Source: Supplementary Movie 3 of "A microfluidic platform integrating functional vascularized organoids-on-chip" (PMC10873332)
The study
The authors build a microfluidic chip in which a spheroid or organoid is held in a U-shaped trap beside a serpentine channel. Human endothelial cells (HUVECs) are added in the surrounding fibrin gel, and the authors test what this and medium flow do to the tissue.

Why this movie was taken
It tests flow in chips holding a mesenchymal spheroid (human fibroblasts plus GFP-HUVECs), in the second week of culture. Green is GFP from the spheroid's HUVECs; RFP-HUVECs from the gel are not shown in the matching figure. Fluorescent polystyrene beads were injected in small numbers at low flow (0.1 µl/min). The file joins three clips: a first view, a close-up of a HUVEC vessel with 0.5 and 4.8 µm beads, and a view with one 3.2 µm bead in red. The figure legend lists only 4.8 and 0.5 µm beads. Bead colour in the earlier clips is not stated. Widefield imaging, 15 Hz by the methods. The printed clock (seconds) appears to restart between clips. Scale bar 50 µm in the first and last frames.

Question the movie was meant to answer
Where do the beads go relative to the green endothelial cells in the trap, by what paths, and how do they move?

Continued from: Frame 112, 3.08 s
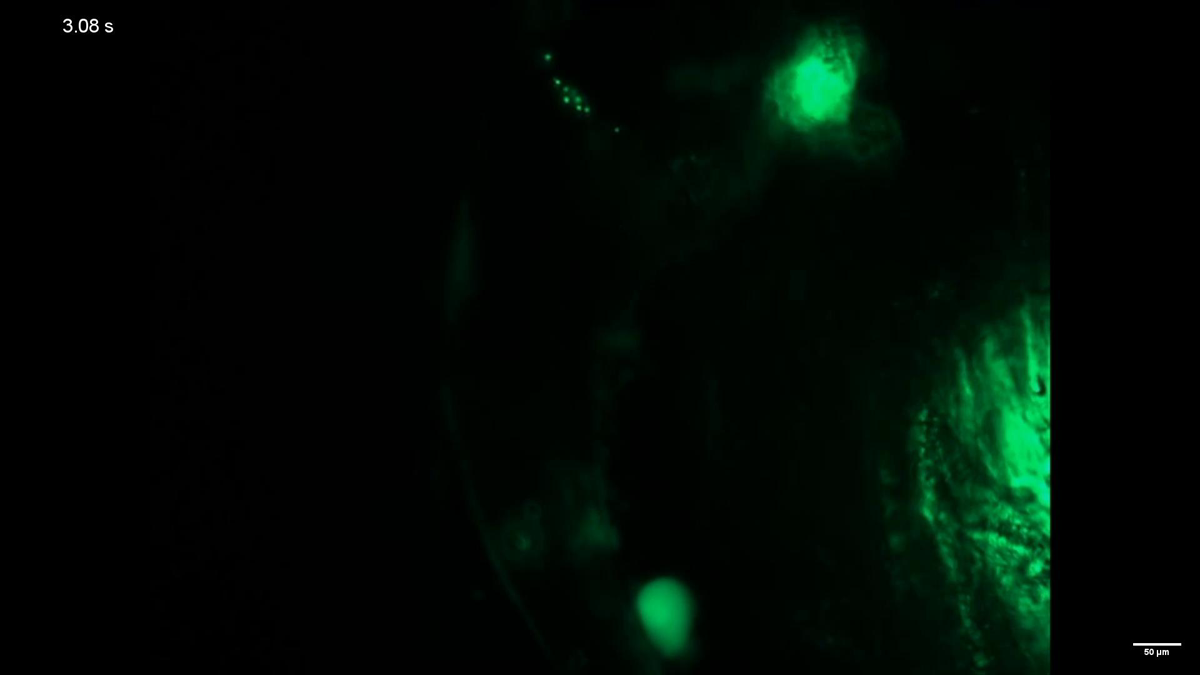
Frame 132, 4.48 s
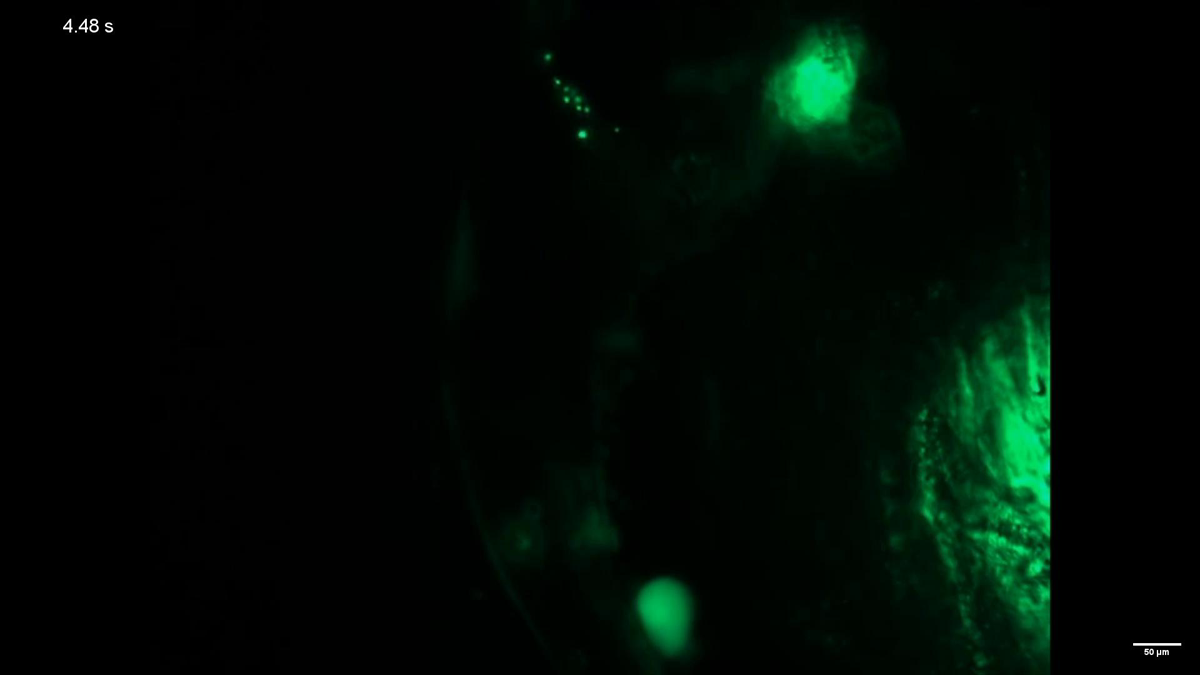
The vessel is still carrying fast flow, and one bead slows sharply at the entrance to the bend. At 3.29 s two faint, long arcs curve from the textured body's side, the path earlier beads took, and through 3.50 s this pair runs on near the inner edge, so the slow trace at 2.87 s probably did not mark a general drop in flow. Another bead streaks into the bend at 3.71 s, leaving a faint smear near the border at 3.78 s.

At 4.27 s a streak lies between the textured body and the fine puncta. It advances beside them at 4.34 s, and from 4.41 to 4.48 s it is a compact, sharp spot that moves only about an eighth as far per frame. This bead left the fast stream and lost most of its speed, repeating what another bead did at the same place at 0.35–0.56 s. Drag near endothelium, adhesion or a local eddy could do this; so brief a halt cannot show that it is stuck. A second arrival strengthens the idea that the puncta are beads held at this slow site, rather than vesicles, although the spot looks larger and brighter than they do.

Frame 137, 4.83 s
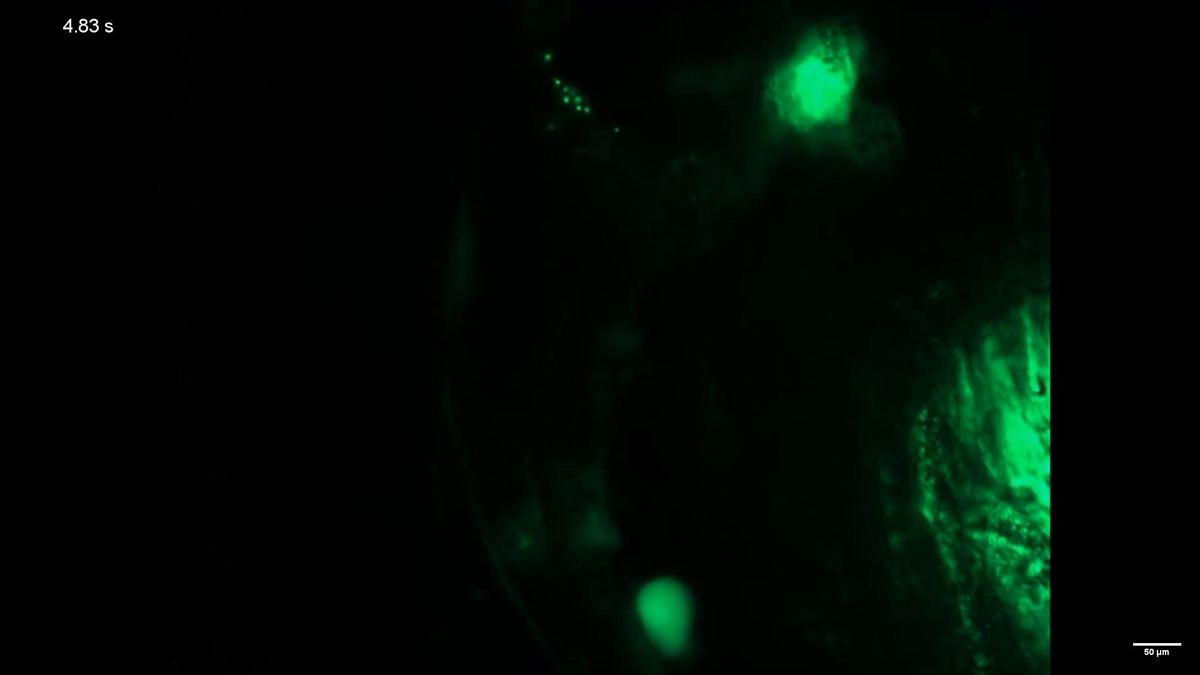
The vessel carries another large bead, probably 4.8 µm, around its bend in about 0.3 s while smaller particles travel the same lumen, probably more slowly. At 4.55 s the bead's broad, blurred trail crosses the textured body without displacing it, probably at another depth. The bead sharpens into focus at 4.62 s, bends between the curved border and inner edge, leaves past the unmoved oval body at 4.76 s and is gone by 4.83 s, repeating the earlier direction as pressure-driven flow predicts.

Thin, faint streaks run parallel to its path, ahead of it and behind it. They are far narrower and dimmer, so they are probably 0.5 µm beads; if the 4.55 s and 4.62 s streaks are one particle, it moves at about half the large bead's speed, perhaps nearer a wall.

The spot I suspected of slowing near the puncta did not stick: it dims and drifts toward the curved border, suggesting weak flow or an eddy there, while the puncta stay put.

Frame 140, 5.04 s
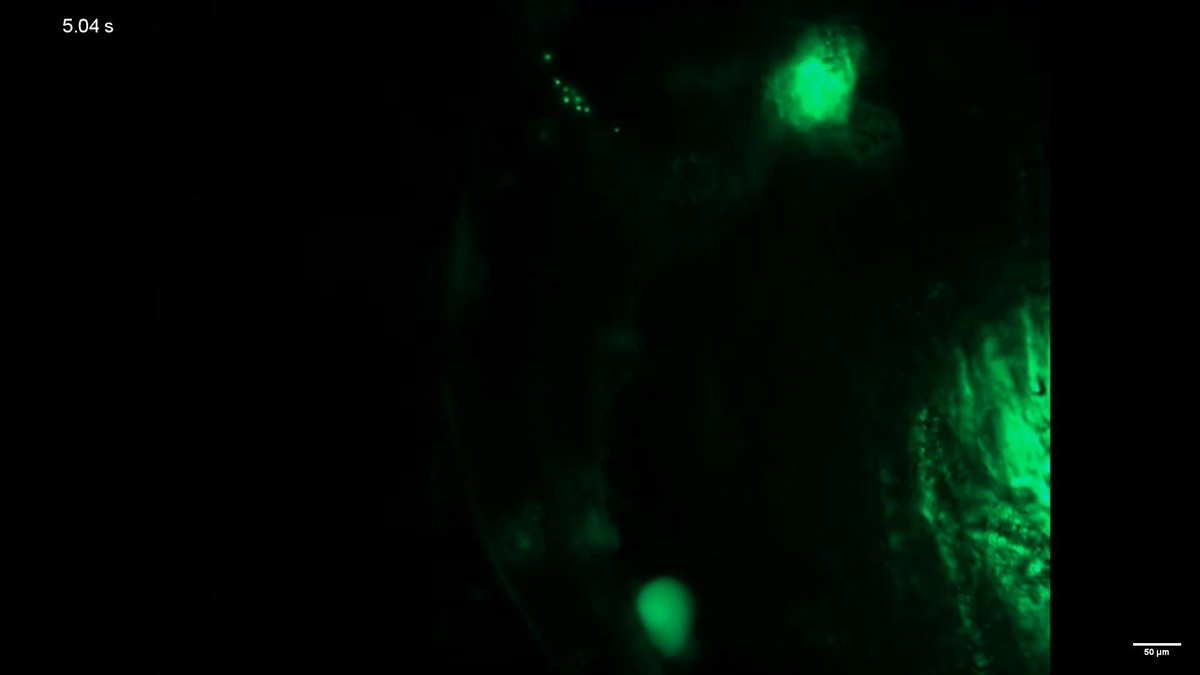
The vessel keeps carrying small particles, probably 0.5 µm beads, after the large bead has gone, and they sort into faster and slower lanes. At 4.90 s two faint, short streaks lie at the bend's entrance. By 4.97 s the leading one appears to have turned lengthwise beside the curved border, with the other following where it had been; at 5.04 s only a dim smudge remains of the follower. Farther inside, longer, thinner streaks run parallel to the border. If those at 4.83 s and 4.90 s are one bead, it moved somewhat faster than the border pair in the same direction. That fits laminar flow, quicker away from the wall, though unknown depths and such faint links keep this tentative.

The spot below the puncta continues to drift slowly toward the border, roughly tenfold slower than the entering pair. It is therefore probably in near-wall or sheltered fluid, while the puncta beside it remain fixed.

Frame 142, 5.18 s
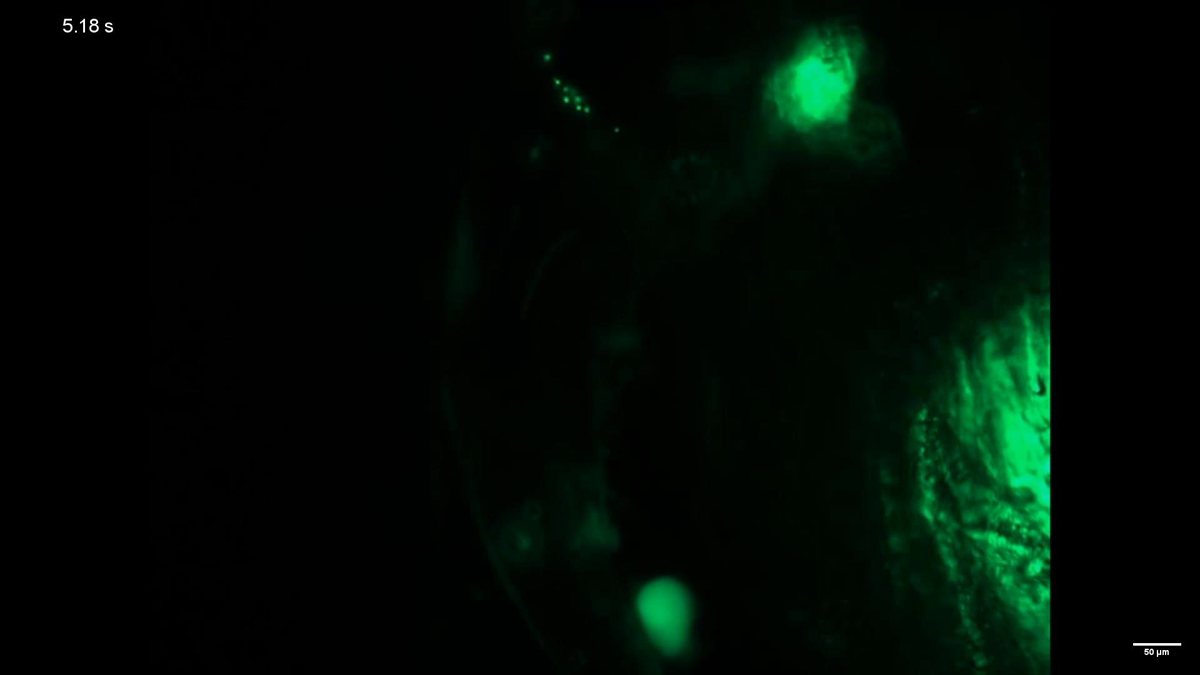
The tissue beside the bend lights up again for a single moment, strengthening the case for a second flow path at another depth. At 5.11 s a broad glow reveals the lengthwise striations between the vessel's inner edge and the large GFP-HUVEC, and by 5.18 s the dim space is dark again, while the textured and oval bodies stay steady. The glow sits in the same place and lights the same striations as the one at 3.01 s, and both come about 0.35 s after a large bead leaves past the oval body. So exact a repeat suggests, though two events cannot prove it, that the vessel loops back and returns the same bead out of focus. Separate beads in a neighbouring branch remain possible. The GFP-HUVEC is again left brighter, by about 11%, so each bead may come to rest beside it.

Inside the bend, a short, faint streak at its entrance at 5.11 s seems to continue beside the curved border at 5.18 s, while a longer arc lies farther inside. Both are probably small beads, and the longer smear within one exposure fits faster flow away from the border. The slow spot has passed the fixed puncta and is picking up speed as it nears the bend.

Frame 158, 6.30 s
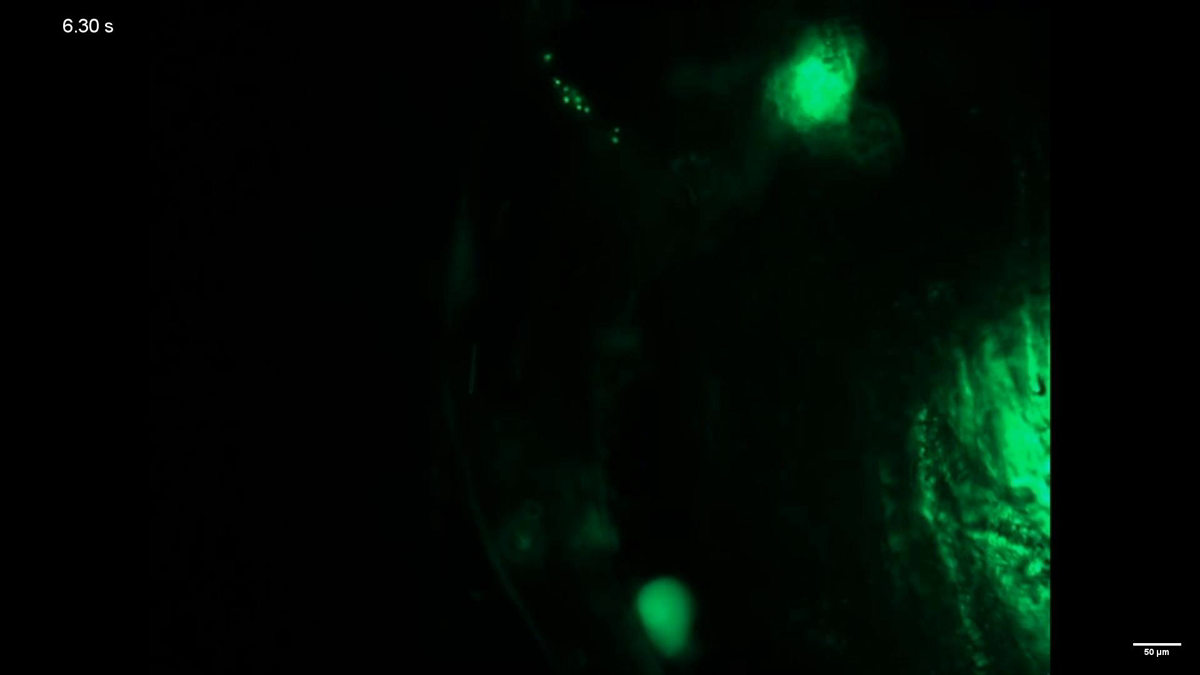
The vessel appears to be catching a bead on its wall while the stream beside it keeps moving. A small bead comes in from the textured body's side at 5.25 s, keeping close to the wall, and by 5.39 s reaches the outermost fixed punctum. There its speed drops to about a tenth; it creeps past that punctum until about 5.8 s, then holds still. It matches the puncta in size and brightness, so they are now much more likely trapped beads, probably 0.5 µm, than endothelial vesicles. Near-wall drag plus adhesion to endothelium or matrix could stop it, but less than half a second of stillness does not prove firm attachment. The earlier slow spot instead turns with the bend, speeds up and fades out of focus by about 5.7 s, so this pocket releases some beads and keeps others.

Faint arcs still round the bend at 5.53 and 5.74 s, and by 6.23 s a thin streak runs lengthwise close to the curved border, showing that flow persists. At 6.30 s that streak has not moved at all, so this is probably a repeated image, not halted flow. No large bead and no deep glow are seen, consistent with, but weak support for, the glow coming from large beads.

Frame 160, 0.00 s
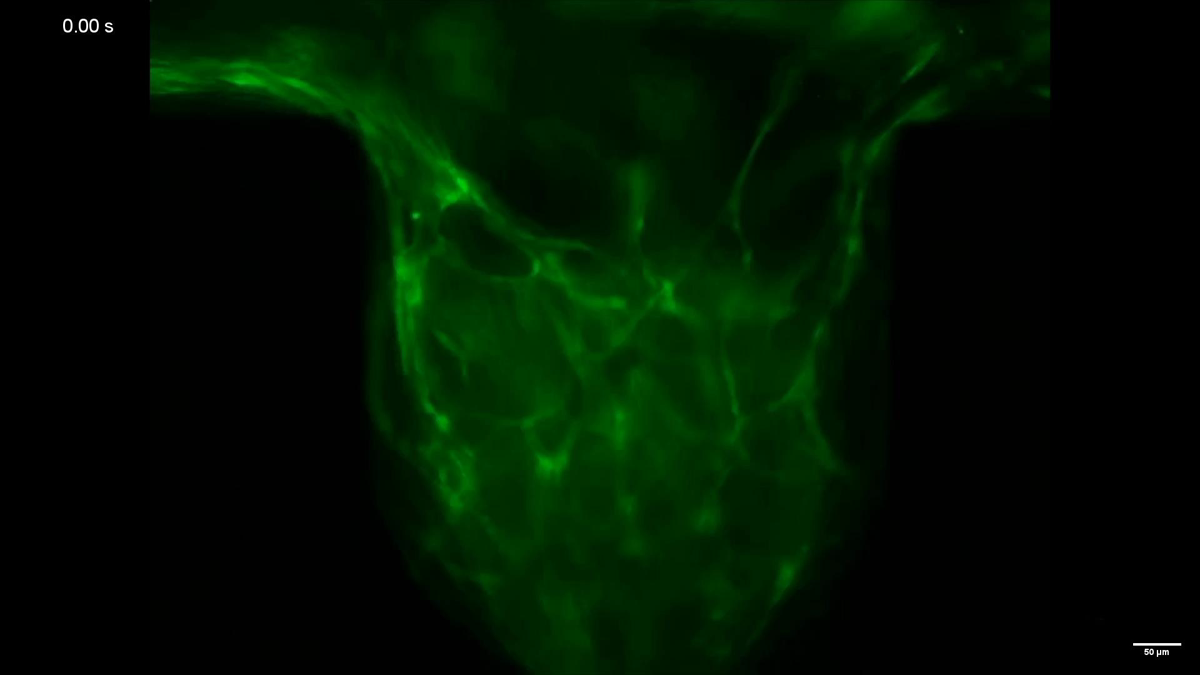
The clock has restarted on the third view, so the new layout is a different field, not remodelling. It shows most of a trap, about 0.5 mm wide, in which GFP-HUVECs form a connected network. Bundled strands bend around both shoulders of the mouth and follow the trap walls, while thinner cords, roughly 10 µm wide, branch and join across the interior. This arrangement offers possible routes between the mouth and the deeper tissue, but continuous GFP does not prove continuous lumens.

The smooth-edged oval space beside one shoulder, nearly 100 µm long, could be a wide lumen or simply a mesh filled by unlabelled fibroblasts and matrix. The diffuse signal between cords is probably out-of-focus endothelium or fibroblast autofluorescence.

The 3.2 µm bead is not identifiable yet. A compact spot near that shoulder lacks a distinct second colour, so it may be a trapped bead or a rounded cell. The bead's path should test which of these routes are open.

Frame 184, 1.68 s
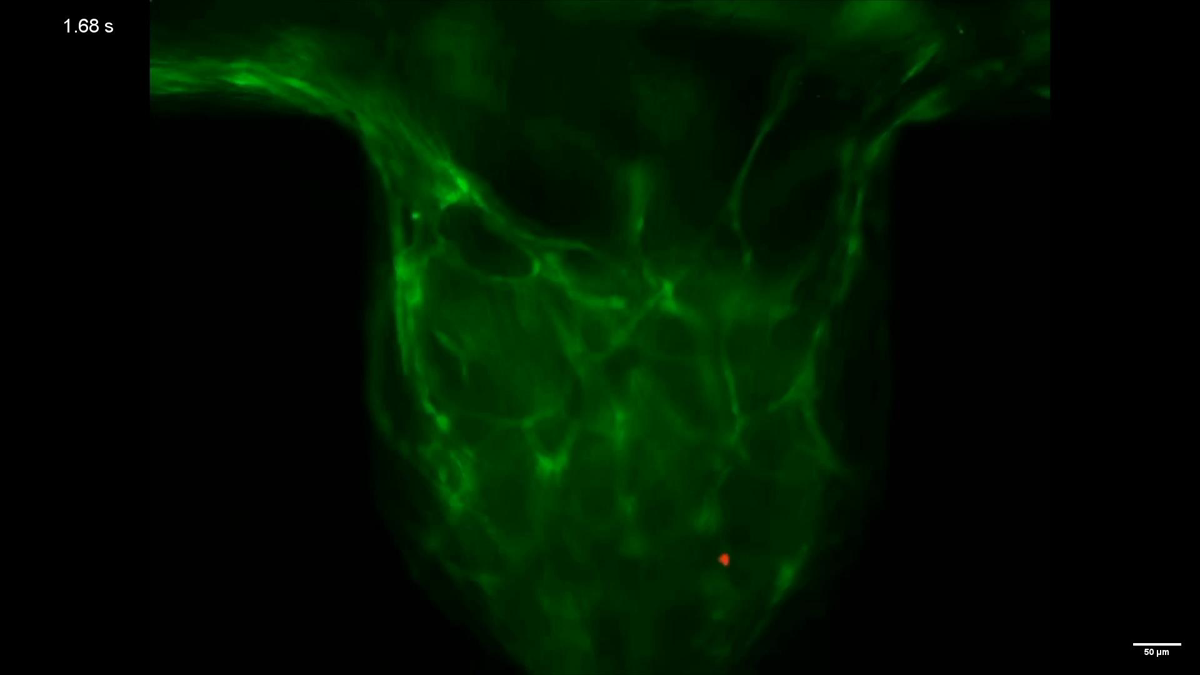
The GFP-HUVEC network now conducts a bead from outside the trap, around one shoulder of the mouth and deep into the tissue. The red 3.2 µm bead first appears at 0.07 s on the GFP-HUVEC bundle leading to the trap and travels along it at roughly 2 mm/s. It reaches the bright shoulder junction by 0.21–0.28 s and then slows about fivefold, averaging about 0.4 mm/s. Flow dividing among many branches, or entering wider ones, would slow it like this.

The bead skirts the oval space, reaching its far end by 0.56 s, and follows a cord inward. At 0.84 s it dips, then turns back up a thin cord to the neighbouring branch point by 0.98 s, passes it, and by 1.19 s is heading inward beside the long strand, past its lower junction by 1.40 s and deeper by 1.68 s. Such detours along cords are hard to explain by diffusion or seepage and fit pressure-driven flow through connected lumens. Its steps alternate between long and short while the bead stays compact, so pulses or uneven frame spacing are likely and only averages are safe. At the last position no clear GFP wall surrounds the bead, so that stretch may be lined by dim, out-of-focus or unshown RFP-HUVECs, or unlined. The network does not visibly deform.

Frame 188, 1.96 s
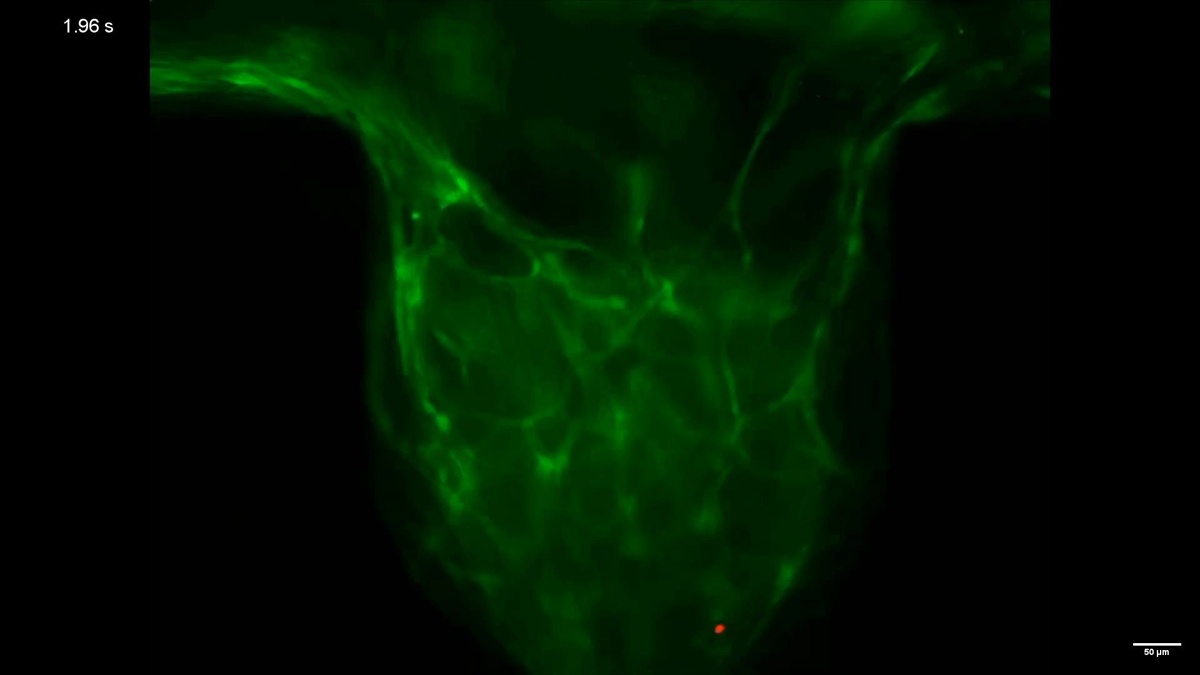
The red 3.2 µm bead keeps travelling toward the trap's base, and its last visible run gives no sign of slowing. It covers about 50 µm by 1.75 s and a further 20 µm by 1.82 s. Long and short steps have alternated like this for most of its path, and together they average about 0.5 mm/s, in line with the rest of its journey through the trap. The nearly straight run fits continued channelled flow, although no distinct GFP-HUVEC walls enclose it.

From 1.82 to 1.96 s the bead stays at exactly the same place. Because the close-up ended with a repeated image in which even a moving streak was frozen, this pause is probably also a held image rather than an event in the tissue. A real halt, by wedging in a narrow branch, adhesion or a dead-end pocket, cannot be excluded, but it would have to be abrupt, and the movie offers no later position to test it. Where the bead goes next, and whether it leaves through the base, remains unknown. The GFP-HUVEC network does not visibly move.

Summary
GFP-HUVECs in the mesenchymal spheroid form a branched network, and parts of it, or spaces beside it, act as open conduits for medium. In the first view, a bead enters at the mouth at about 0.2 s and crosses a dim space at roughly 0.4 mm/s. It then runs at about 1.8 mm/s through the outermost sparse-flank segment (0.77–0.91 s). As a defocused glow it probably crosses to the opposite meshwork by 1.26 s and stays there.

In the close-up, beads follow one curved vessel in one direction. Large beads, probably 4.8 µm, round the bend in 0.2–0.3 s (2.52–2.66 and 4.55–4.76 s). Smaller ones travel the same bend at different speeds (already at 0.14–0.56 s), as expected if drag slows fluid near walls. Fixed puncta beside this stream are probably trapped beads.

In the third view, the 3.2 µm bead arrives along the GFP-HUVEC bundle outside the trap at roughly 2 mm/s. It rounds the shoulder and slows to about 0.4 mm/s, winding along cords toward the base until 1.82 s. The network stays visibly fixed: endothelial remodelling normally takes minutes to hours.

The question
The movie answers this partly. Beads move fast and directionally along curved, repeatable paths, fitting pressure-driven flow rather than diffusion through matrix. The clearest evidence is the large beads rounding the bend, the streak between GFP-HUVEC margins at 0.84 s in the first view, and the 3.2 µm bead turning back up a cord to a branch point (0.84–0.98 s). No clear GFP wall encloses that bead's last stretch. Some beads slow or stop beside a wall or at another depth. One focal plane, sparse beads and missing RFP-HUVECs leave enclosure by endothelium unproven. The doubtful close-up scale bar prevents firm speeds there, and frame spacing looks uneven, so only averaged speeds are safe.

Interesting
First, each large bead's exit in the close-up is followed about 0.35 s later by a glow in the same place (3.01 and 5.11 s), and each glow leaves the large GFP-HUVEC lastingly brighter. The vessel may loop back at another depth and deliver beads beside that cell, or a separate branch may carry other beads. Confidence is moderate with two events; fast volumetric imaging of more beads could decide.

Second, three beads leave the stream at one spot beside the fixed puncta and slow about tenfold (0.35–0.56, 4.27–4.48 and 5.25–5.46 s). One then holds still (5.8–6.23 s), while the other two drift past. This could mark a low-shear pocket or a sticky patch of endothelium. I am fairly confident of local slowing, but not of its cause. Comparing inert-coated with plain beads, mapping flow and staining adhesion molecules would test it.

Third, bead speed changes several-fold at the trap's entrance: the 3.2 µm bead slows on passing the shoulder, whereas the first-view bead gains speed on entering walled segments. Local lumen size and branching probably set this, but unsteady pumping could contribute. The 3.2 µm bead's final standstill (1.82–1.96 s) is probably a repeated image, so its fate is unknown. Longer tracking at even frame spacing, both HUVEC colours, CD31 staining and dextran perfusion would help.

